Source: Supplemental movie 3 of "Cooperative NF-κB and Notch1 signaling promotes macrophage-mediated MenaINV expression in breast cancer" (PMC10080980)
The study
The authors ask how contact with macrophages changes expression of MenaINV, an isoform of an actin regulatory protein, in breast cancer cells, and test what the Notch1 and NF-κB signalling pathways do in it, using cultured cells and mouse tumours.

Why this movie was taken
It is one of a set of four treatments (control, TNFα, Jagged1, TNFα plus Jagged1) of the same reporter cells; this one is Jagged1 alone. The cells are human MDA-MB-231 breast cancer cells stably expressing GFP-p65 (green), a fluorescent copy of the NF-κB transcription factor p65. The reporter is read by its location: cytosolic when NF-κB signalling is inactive, nuclear when it is active. Cells were serum starved overnight, then given 80 µM Jagged1 (printed as 80 µm), a Notch1 ligand found on macrophages; one image was taken before treatment as time 0. Single panel, live epifluorescence, 40× objective, one image about every 2.5 min for 4 h. No clock or scale bar is visible in the frames supplied.

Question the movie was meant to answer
Does Jagged1 alone change where GFP-p65 is in the cell over 4 h, and if so, when and by how much?

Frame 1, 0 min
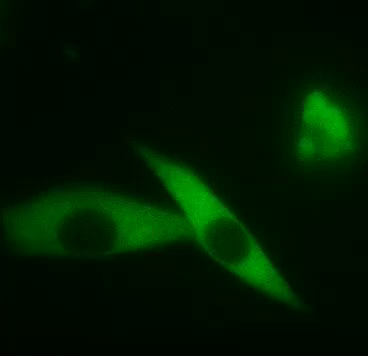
The NF-κB pathway is at rest in the two spread cells: GFP-p65 fills the cytoplasm and is largely excluded from the nucleus, which stands out as a dark oval in each. The faint nuclear signal may be mostly out-of-focus cytoplasm above and below, since this is epifluorescence. In resting cells generally, IκB proteins bind p65 dimers, mask their nuclear localisation signal and keep them mostly cytosolic. TNFα activates IKK, which marks IκB for destruction; p65 then enters the nucleus, typically within tens of minutes, and induces new IκBα that helps carry it back out.

Jagged1 acts through a different receptor. When it engages Notch1, proteolysis releases the Notch intracellular domain, which enters the nucleus to regulate transcription. The experiment asks whether this input alone also frees p65. Crosstalk has been reported in other cells, but added ligand may signal weakly if it cannot pull on Notch as a neighbouring macrophage would.

The elongated, spindle shapes are typical of mesenchymal-like MDA-MB-231 cells, and the narrow cell is brighter, probably from higher reporter expression or greater thickness. The third cell is compact and lumpy, perhaps poorly attached or dying; its nucleus cannot be identified, so the two spread cells provide the usable baseline before Jagged1.

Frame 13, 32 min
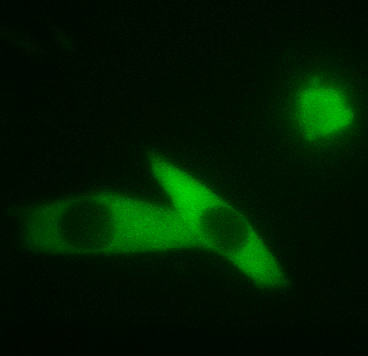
NF-κB stays at rest through the first half hour of Jagged1: GFP-p65 remains cytosolic in both spread cells, and their nuclei stay at about a third of the cytoplasmic signal. In the companion TNFα movie a nucleus fills by about 15 min, so Jagged1 is not producing a comparable fast IKK response here. A slower route through Notch-driven transcription remains possible, and the reporter cannot tell us whether Notch1 was engaged.

The cytoplasm itself is briefly disturbed. At 11 min GFP-p65 breaks into bright and dark bands in the broader cell; at 13 min both cells are mottled, and by 19 min only a dim patch remains at one end of the narrow cell, whose edge puts out small buds. Both cells are even again by 21 min. Probably local contraction or short-lived vacuoles displaced the cytosol, though an imaging disturbance is possible. The nuclei take no part, so this is not p65 import.

The narrow cell also draws in both tips and becomes shorter and broader, and its neighbour's free end pulls back, probably as adhesions release and actomyosin contracts. The compact cell is blebbing: lobes appear, vanish and re-form within minutes, probably as cortical contraction pushes cytoplasm out. That fits either a living, weakly attached cell or early apoptosis.

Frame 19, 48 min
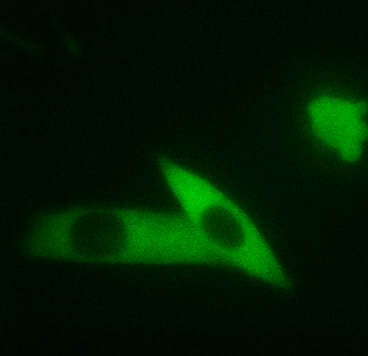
NF-κB remains at rest 48 min into Jagged1: GFP-p65 is still cytosolic in both spread cells and their nuclei never fill, even briefly. With sampling every 2.5 min, a TNFα-like pulse of import and re-export would have been hard to miss. Location reports only the balance of the two, though: in resting cells generally, some p65 shuttles continuously and IκBα-linked export outpaces import, so a small rise in flux could go unseen.

The broader cell keeps drawing in its free end, losing its thin trailing extension, while its nucleus shifts toward the narrow cell and the two overlap more. Rear detachment and contraction probably pull the body and nucleus forward together, as in ordinary migration.

The compact cell still blebs vigorously, pushing out large lobes and resorbing or replacing them between successive images. It keeps its soluble reporter and sheds no visible fragments, so its membrane is probably intact; early apoptosis remains possible.

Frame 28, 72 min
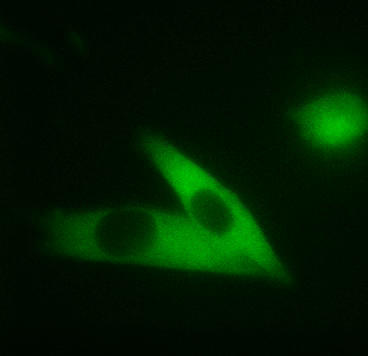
NF-κB stays at rest 72 min into Jagged1: GFP-p65 remains cytosolic and both nuclei stay dark throughout the interval. The faint haze over the narrow cell's nucleus probably includes light from the neighbour's overlapping cytoplasm, so a slight rise there would not count as import.

The narrow cell switches from retraction to protrusion. Its free end puts out small projections from about 56 min, then lengthens and broadens by 72 min, while its nucleus shifts toward that end. Local actin assembly probably drives the extension. The broader cell keeps migrating: its front advances across the narrow cell toward the opposite tip as its nucleus and rear follow, supporting the earlier reading of coordinated migration. These movements show active cytoskeletons, but do not show that Jagged1 caused them.

The compact cell loses its distinct large lobes and becomes rounder by 69–72 min. Its blebbing may be subsiding, or the cell may be lifting away from the substrate, since blurring could hide small blebs.

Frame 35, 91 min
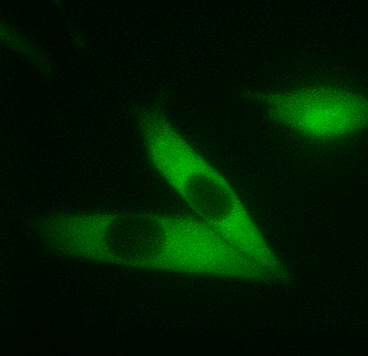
NF-κB stays at rest in both spread cells through 91 min of Jagged1, with GFP-p65 still cytosolic and both nuclei dark. The narrow cell's nucleus moves largely clear of its neighbour yet keeps a faint haze, so the overlap I blamed at 72 min is not the whole source; its own cytoplasm above and below, or a small nuclear pool, probably contributes.

The narrow cell keeps extending its free end, where a side bump, a knob and finally a forked tip come and go within minutes. It is probably testing adhesion sites by local actin assembly while its nucleus follows. The broader cell's nucleus creeps forward, but its front stops at the shared tip.

The compact cell sends out a thin process from 75 min and flattens into a tapered shape by 91 min, still blebbing at 85–88 min. Blebbing had not ended, and this respreading makes a living, reattaching cell more likely than an apoptotic one. As it flattens, no dark nucleus appears; instead an oval in its middle stays about twice as bright as the rest. That could still be a thick cell centre, but it is also where and how a p65-filled nucleus would look.

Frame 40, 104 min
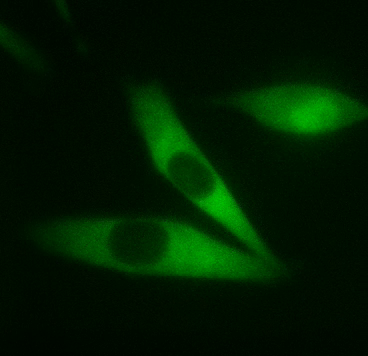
NF-κB stays at rest in both spread cells at 104 min: GFP-p65 remains cytosolic and neither nucleus fills. The narrow cell's nucleus is now clear of its neighbour but keeps the same faint haze, so overlap no longer explains it; the cell's own cytoplasm or a small, steady nuclear pool remains possible.

The third cell probably differs. By 101–104 min its side projection has merged into a smooth, tapered front and it is a spread spindle like its neighbours, which further favours a living cell. Yet it has no dark nucleus. Its middle holds an oval about twice as bright as the cell around it, with a fairly distinct edge, so this is probably a nucleus that already holds concentrated p65. Extra thickness is a weaker explanation now that the cell has flattened. When p65 entered is unknown, because the nucleus was hidden while the cell blebbed, so entry could even predate Jagged1.

The narrow cell migrates away from its neighbour. A thin projection beside its front lengthens by 96 min, then gives way to a broad, blunt front by 99 min as the nucleus follows. Its body peels off the broader cell, opening a gap, while its narrowing rear stays held at the shared tip, probably by adhesions under tension. The broader cell barely advances.

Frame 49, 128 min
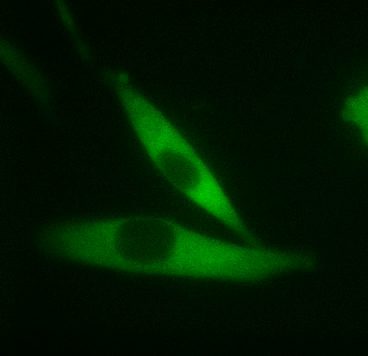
NF-κB remains at rest in both spread cells at 128 min: GFP-p65 stays cytosolic and neither nucleus fills. The narrow cell's nuclear haze is at most slightly stronger as the cell narrows, which thicker cytoplasm above and below could explain.

The third cell probably sends p65 back out. From 112 to 125 min its bright oval fades until it matches the cytoplasm, while the rest of the cell brightens, and a small dark spot within the former oval becomes clear. A spot that size in a cell with no dark nucleus is probably a nucleolus excluding GFP-p65, as in TNFα-treated companion cells, so the nucleus still holds as much p65 as the cytoplasm. Export driven by new IκBα would explain the fall, but thinning of the cell centre may contribute. Between 125 and 128 min the cell abruptly retracts into a lobed body at the field edge, probably by losing adhesions under tension, and its nucleus can no longer be followed.

The narrow cell loses its broad front between 112 and 117 min, leaving a point that carries a small knob by 128 min. Its rear also slides back along its neighbour, so protrusion has probably given way to contraction. The broader cell resumes advancing: a thin process pushes past the shared tip by 117 min and widens, while its nucleus and opposite end follow.

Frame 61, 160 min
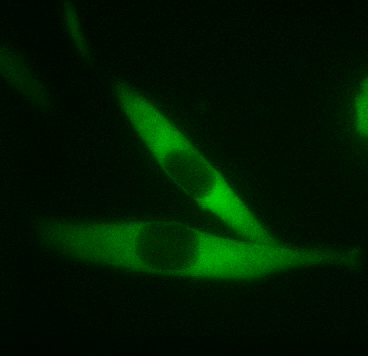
NF-κB remains at rest in both spread cells 160 min into Jagged1: GFP-p65 stays cytosolic and no nucleus fills, even briefly. The narrow cell's nuclear outline enlarges by about 139 min and its haze becomes no stronger, perhaps slightly weaker. This argues against slow p65 accumulation and fits a nucleus that has flattened or turned, with less cytoplasm above and below it.

The narrow cell reverses direction. Its knob disappears by 139 min, its former front draws back, and its nucleus shifts toward the shared tip as that end widens along the neighbour. Protrusive activity has probably moved to the former rear.

The broader cell elongates: its leading process lengthens unevenly, with a small swelling at 155 min and a splayed tip at 160 min, while its nucleus follows steadily. Its opposite end stays put, so protrusion is outpacing rear release.

The third cell resumes blebbing, its lobes rounding, withdrawing and re-forming. It is contractile but still cannot be scored for p65.

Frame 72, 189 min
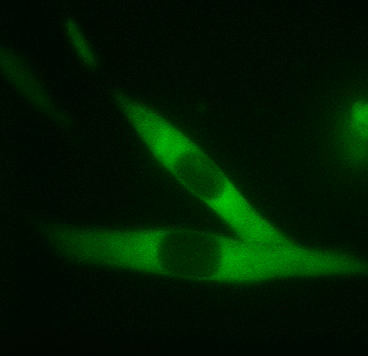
NF-κB remains at rest in both spread cells at 189 min: GFP-p65 is still cytosolic and no nucleus fills. The narrow cell's nuclear haze looks slightly stronger by 184-189 min, but stays far below its cytoplasm. The cell and nucleus are also narrowing, so extra cytoplasm above and below could explain this as well as a small rise in nuclear p65.

The broader cell turns its slender leading process into a wider front. A thin, faint sheet spreads along the side nearest the narrow cell by 176-179 min, probably a lamella built by branched actin, though overlap leaves its owner uncertain. By 189 min it has tapered again. The nucleus hardly moves until about 171 min, then advances as the rear narrows and starts to follow, so rear release is probably catching up.

The narrow cell continues its reversal, its former front thinning to a point while the opposite end broadens against its neighbour. The third cell keeps blebbing, but its blurring by 189 min suggests that part has lifted.

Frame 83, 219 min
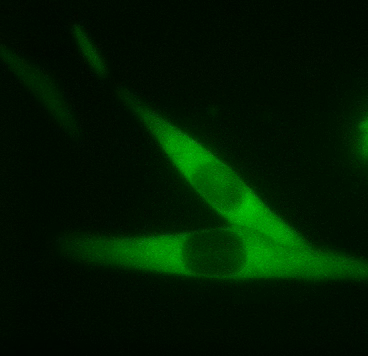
P65 begins to enter the narrow cell's nucleus near the end of this interval, more than three and a half hours into Jagged1. Its nuclear signal holds at about a third of the cytoplasm until 208 min, then climbs in every image from about 211–213 min to over half by 219 min. The whole nucleus brightens, one side ahead of the other, and it does not shrink, so cytoplasm folded over a tilting nucleus is unlikely. The broader cell's nucleus stays dark in the same images, which excludes a change in illumination or focus.

This is what loss of IκB, with import outpacing export, would produce. Nuclear envelope rupture could also let p65 in, and one cell does not establish a Jagged1 response.

The narrow cell's abandoned front becomes a thin tail that lengthens almost to a dim, slender neighbouring cell by 203–208 min, then partly withdraws by 213 min, while its body thickens along the broader cell. The broader cell's nucleus keeps advancing as its rear follows, supporting continued rear release.

The third cell shows sharp lobes again by 195 min as it leaves the field, so its earlier blur was not evidence of lasting detachment.

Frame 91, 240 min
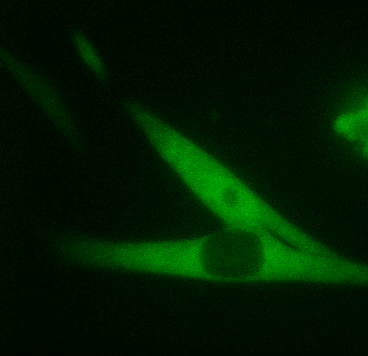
P65 keeps entering the narrow cell's nucleus until, at four hours of Jagged1, the two compartments are equal. The nuclear signal rises from over half of the cytoplasmic level at 219 min to about 0.8 at 229 min and 1.0 at 240 min, leaving only a small dark spot that is probably a nucleolus excluding GFP-p65. The cytoplasm dims by about a fifth as the nucleus brightens, so p65 is moving between compartments rather than simply being made.

IκB loss with import outpacing export would explain this. The climb takes about 30 min, against less than 10 min in the companion TNFα cell, so the input is probably weaker or slower. Nuclear envelope rupture could also equalise the compartments, though a gradual rise does not suggest a sudden large breach. The persistent nucleolus and spindle shape argue against mitotic envelope breakdown.

The broader cell's nucleus stays dark at about 0.3, so cells sharing one dish and touching respond differently. The delay fits an indirect route, perhaps Notch-driven transcription or secreted cytokines. The companion control cell never fills, but one cell cannot exclude spontaneous entry, which does occur in unstimulated fibroblasts [PMC3942427].

A slit opens between the two cells by 227 min as their contact partly separates. The third cell re-enters the field, still blebbing and unscorable.

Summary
GFP-p65 location reports the balance between NF-κB import and export. In resting cells generally, IκB holds p65 in the cytoplasm; losing it lets p65 enter the nucleus. Here the two spread cells rested for more than 200 min of Jagged1, with nuclei at about a third of the cytoplasmic signal and no TNFα-like early pulse. The narrow cell's nucleus then filled from about 211 min, reaching about 0.8 of its cytoplasm at 229 min and equality at 240 min, leaving a probable nucleolus dark. Its neighbour's nucleus stayed dark. The third cell, once it had spread by 104 min, probably already held concentrated nuclear p65, which fell to the cytoplasmic level by 125 min.

All three cells kept remodelling their cytoskeletons. The cytoplasm of both spread cells became banded or mottled at 11–19 min, then even again. The narrow cell advanced until about 112 min, then retracted that front and shifted toward its neighbour from about 139 min. The broader cell lengthened and moved its nucleus forward, with rear release catching up after about 171 min. The third cell blebbed, spread into a spindle by 104 min, then retracted between 125 and 128 min and resumed blebbing. Dim neighbouring cells could not be scored.

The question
Partly answered. Jagged1 gave no early or shared response: the two cells scorable from the start kept dark nuclei past 200 min. One then changed late, going from about one third to one in nuclear-to-cytoplasmic signal within about 30 min; the other did not change. The third cell probably had nuclear p65 at about 90–125 min, but its starting state was hidden, so its entry cannot be timed or tied to Jagged1. Out-of-focus cytoplasm adds to every nuclear value. In companion movies the control MDA-MB-231 cell stayed dark, the TNFα cell filled by about 15 min and emptied again by about 175 min, and a Jagged1-treated 6DT1 cell filled from about 120 min and kept accumulating p65. Together these fit a slow, uneven, perhaps indirect Jagged1 effect, but so few cells cannot show that Jagged1 caused it. In MDA-MB-231 cells, contact with Jagged1-expressing fibroblasts recruits p65 to a target promoter through Notch1 [PMC6289043], so a link is plausible. The movie ends before showing whether p65 accumulates further or leaves.

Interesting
1. One cell's nucleus fills while its touching neighbour's stays dark. Cell-to-cell differences in Notch1 or IκB could set the threshold, but so could spontaneous activation or nuclear envelope rupture. The difference is clear; its cause is uncertain. Test with many cells, a Notch inhibitor, IKK inhibition and a nuclear-localised red protein that leaks upon rupture.

2. The narrow cell fills over about 30 min, whereas the TNFα cell took less than 10 min. Slower IκB loss, or a rising dose of a secreted cytokine, could explain this. One cell of each makes it weak evidence. Test with a fluorescent IκBα reporter, and by blocking protein synthesis or TNFα receptors during Jagged1 treatment.

3. The third cell alternates between blebbing and spindle shapes, probably a reversible switch in contractility and adhesion rather than apoptosis, and its p65 was probably nuclear as it respread (moderately sure of both). Detachment stress might activate NF-κB in such a cell without Notch. Test with a DNA dye, ROCK inhibition and a caspase reporter, comparing blebbing and spread cells with and without Jagged1.

